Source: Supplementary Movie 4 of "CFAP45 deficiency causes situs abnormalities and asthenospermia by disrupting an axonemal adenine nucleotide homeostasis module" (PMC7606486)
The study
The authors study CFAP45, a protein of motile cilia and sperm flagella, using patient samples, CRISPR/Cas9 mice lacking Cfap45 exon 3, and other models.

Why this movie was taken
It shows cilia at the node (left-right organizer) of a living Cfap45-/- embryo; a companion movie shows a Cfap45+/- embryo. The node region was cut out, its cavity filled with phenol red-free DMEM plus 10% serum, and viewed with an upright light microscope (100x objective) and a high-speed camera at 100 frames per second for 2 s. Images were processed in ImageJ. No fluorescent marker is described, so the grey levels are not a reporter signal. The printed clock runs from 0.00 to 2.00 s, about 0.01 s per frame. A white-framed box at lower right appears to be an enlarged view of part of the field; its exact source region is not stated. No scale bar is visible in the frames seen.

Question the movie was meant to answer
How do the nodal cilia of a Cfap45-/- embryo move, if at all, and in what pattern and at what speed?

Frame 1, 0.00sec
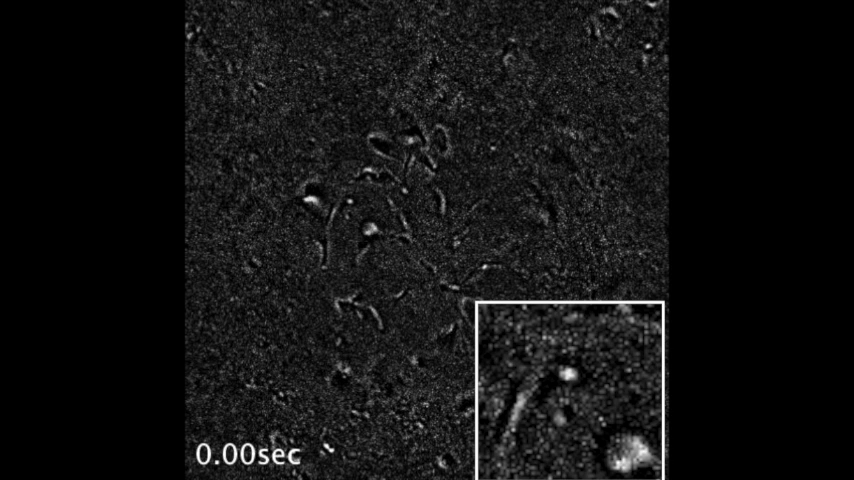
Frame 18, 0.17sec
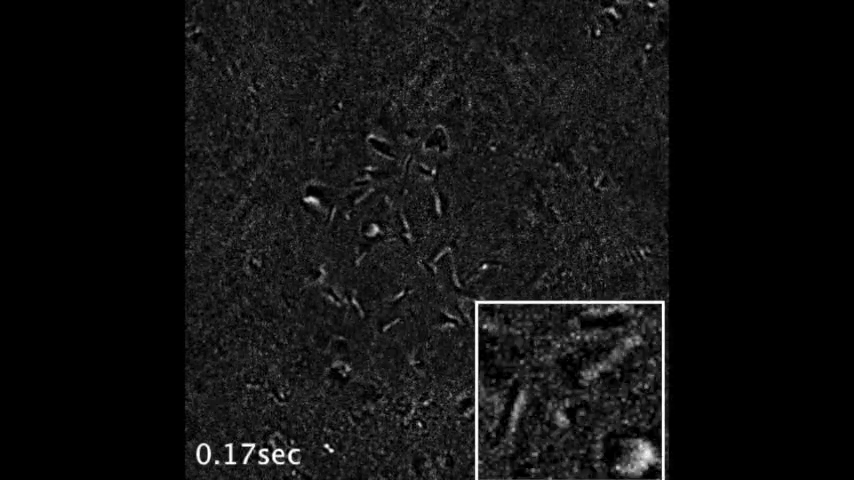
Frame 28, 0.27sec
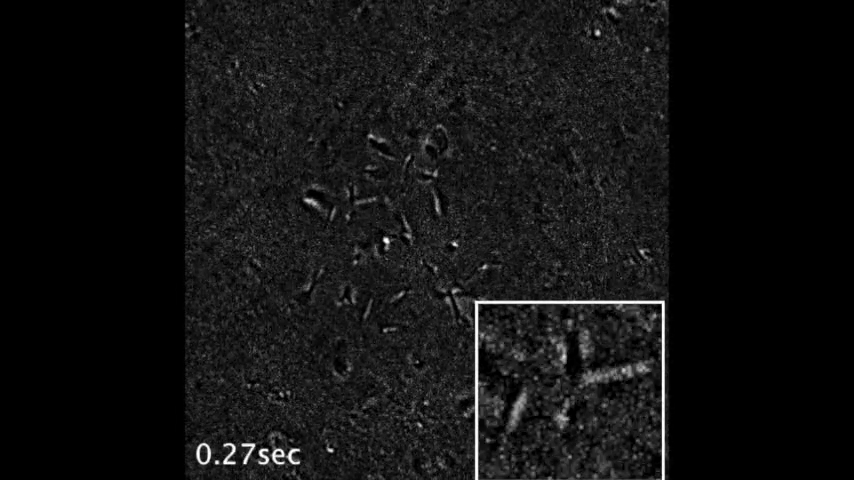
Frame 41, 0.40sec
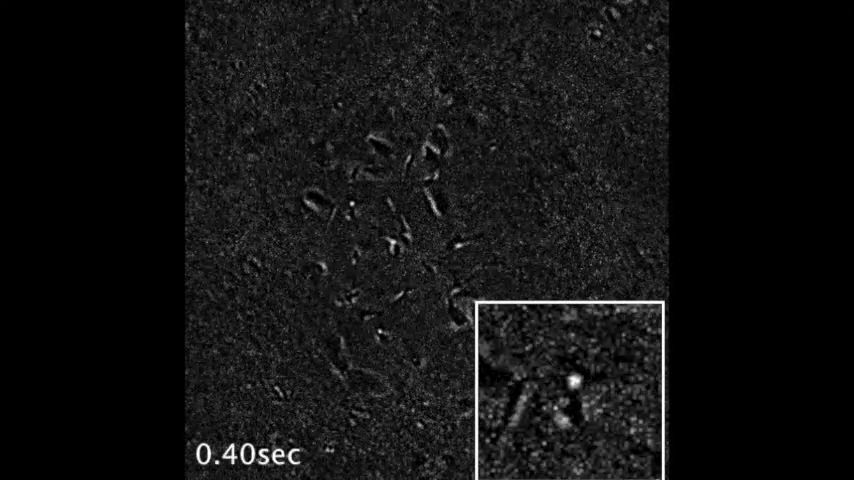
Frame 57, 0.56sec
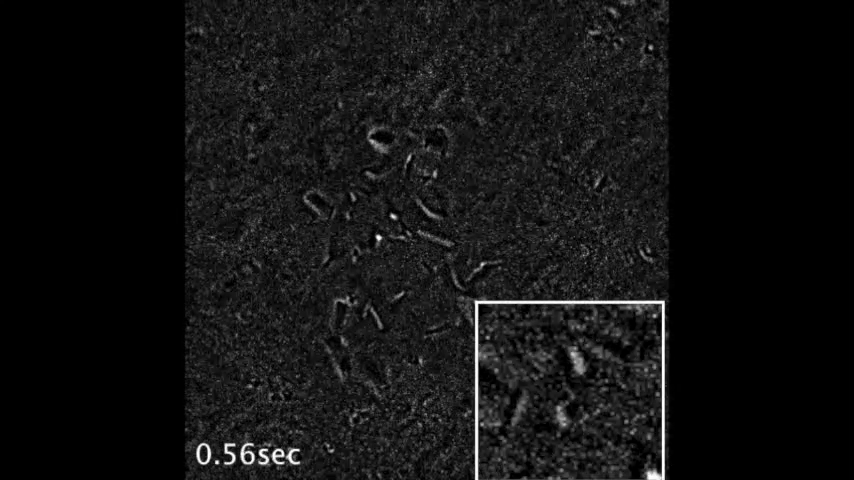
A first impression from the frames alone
A rounded body orbits in two alternating loops, so its full cycle may take about 1.13 s. Seen: the layout matches if the box is a roughly threefold enlargement of the left-middle of the cluster, so the body can be found in the full field. It sits well inside the box near 0.00 to 0.17 s and 1.20 to 1.31 s, but only touches its edge, or stays just below, near 0.56 to 0.80 s and 1.71 to 1.94 s. Between visits it lies to the right, at times as a ring. Successive visits are about 0.55 to 0.6 s apart, and the upper and lower routes alternate. It is wider than a normal end-on cilium. Inference: a swollen or particle-loaded ciliary tip may follow a period-two or figure-of-eight path, or two slow cilia may take turns in this spot. The notes treated it only as a swinging body. Only two of each visit are recorded.

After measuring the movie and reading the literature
Blob on a slow cilium alternates two sides
In one embryo lacking Cfap45, one rounded body, probably on a slow cilium, swings in and out about every 0.57 s but goes to two different places in turn, so its position repeats only after about 1.16 s.

Nodal cilia normally whirl one way in a tilted circle, driving the flow that sets left and right. In this one Cfap45-null embryo, one rounded body does something else. Three limits come first: only 1.7 cycles were recorded, its attachment was not proven, and with one embryo per genotype no cause can be assigned.

The white box is a 2.9-fold enlargement of the left-middle of the cluster, so the body can be followed in the full field. It is one object in all 201 frames, with no duplicated frames and never two bodies at once. Its four left visits alternate: upper, lower, upper, lower, about 12 px apart against 1-2 px scatter. Images of the two upper visits match at 0.94 and of the two lower visits at 0.77; upper against lower is about -0.4. Four alternating visits could still arise by chance once in eight.

Side-to-side movement runs at 1.74 Hz, up-down at 0.86 Hz, with two trackers. After 0.58 s the body is 9.6 px from its earlier place, after 1.15 s 3.1 px. As a control, the inset cilium recurs about equally at 0.47, 0.94 and 1.42 s, as a single loop should. The first reader's alternation therefore holds, with the repeat corrected to about 1.16 s.

The figure-of-eight does not hold up as well. The outline tracker put the right-hand visits low, high, low, but the first could not be centred by its dark core and matches the third only at 0.15; only the second and third clearly differ. To-and-fro motion through the right, with enclosed area changing sign in 3 of 3 excursions, is the safer description.

A bar points from a base near (402,237) toward the body in many frames. I infer a swollen or loaded cilium tip that lies out to each side and passes nearer upright between. Why it alternates is unknown: a small neighbour's posture fits only loosely, its activity does not follow the body, and neither that neighbour nor the inset cilium shares the period.

The heterozygote also has a rounded tethered body, mostly wobbling in place, and no comparable alternating body.

The paper reports rotations per second and flow; the supplement legends searched add nothing on node motion. Counting this body's strokes or full repeats differs twofold, and both fall in the plotted range. Planar, irregular nodal tip paths are known in calaxin mutants, and bulbous nodal tips in Tbx6 mutants. What is left as new is one measured case of alternating sides, a further example of dyskinetic beating.

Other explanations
1. TWO CILIA TAKING TURNS. Against: one continuous track, never two bodies at once. About 0.05.

2. ONE LOOP EVERY 0.57 s WITH JITTER. Against: half-period return distance is three times the full-period one and upper and lower stations look unlike (-0.39 to -0.46). For: four left visits would alternate in 1 of 8 random sequences (my arithmetic), uncorrected for the case having been picked, so chance alternation is not excluded. Single loop with jitter about 0.05; irregular side choice about 0.25.

3. TRUE FIGURE-OF-EIGHT with alternating right turns. For: outline centres low, high, low. Against: first and third right visits correlate only 0.15 and the first has no reliable dark-core centre; right-high was seen once. About 0.2 as the better description.

4. PUSHED BY NEIGHBOURS. By eye a small cilium near (356,260) looked longer when the body was upper-left. Measured areas are 81 and 55 px at the two upper-left visits and 37 and 34 at the lower-left ones, but its posture differs between the two upper-left visits and the right visits give 51, 52, 36: weak. Its activity does not follow body speed (r -0.03, null 5-95% -0.31 to 0.32), and neither its 1.34 s repeat nor the inset cilium's 0.47 s matches. Contact or flow remains possible, about 0.3 as cause.

5. FREE PARTICLE. Against: returns to the same left stations within a few px; bar toward it. About 0.05.

6. PROCESSING ARTEFACT. The clipped, background-suppressed display could leave dark ghosts, but these would stay fixed and the dark centre moves with its rim. It may bias right-hand centres by a few px, not the 12 px left-side separation. About 0.03.

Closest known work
NEAREST: PMC6586612 (passages read). Efcab1/calaxin-null mouse nodal cilia, tips tracked with beads, move irregularly and often in planar trajectories instead of circles. Same: non-circular nodal tip path in a laterality mutant. Left as new: another gene, and a measured full repeat of twice the stroke time in one body.

PMC6008050 (passages read): zebrafish PIH mutants, Kupffer's vesicle cilia classed rotating, irregular or immotile; no alternation in the passages read.
PMC2427182 (passages read): Tbx6-null node cilia with blebs and bulbous tips, fixed tissue.
PMC3866868 (passages read): review, nodal vesicular parcels that touch cilia, a possible identity for the body.
PMC5680276 (passages read): human sperm beat with fundamental plus second harmonic; other cell type.
PMC7817014 (passages read): Cfap53-null node cilia immotile; the movement traced there was a bubble.
PMC12541429 (passages read): Ak8 and Efcab10, ependymal cilia in the passages returned.
PMC5608511 (keyword search, no match).
Searches gave no nodal cilium with alternating sides.

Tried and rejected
Figure-of-eight as the headline: withdrawn after a check, because the first and third right-hand visits do not match (0.15) and the first cannot be centred. Coupling to the small neighbour: by-eye match only partly borne out, activity uncorrelated. Entrainment by the inset cilium: no period match. A null-specific swelling: not supported, the heterozygote also has a rounded tethered body. Flagged heterozygote tile: crowded patch of two cilia. The centroid tracker locked on the highlight; the outline tracker misses the ring around frames 36-51; both give the same 2:1 result.

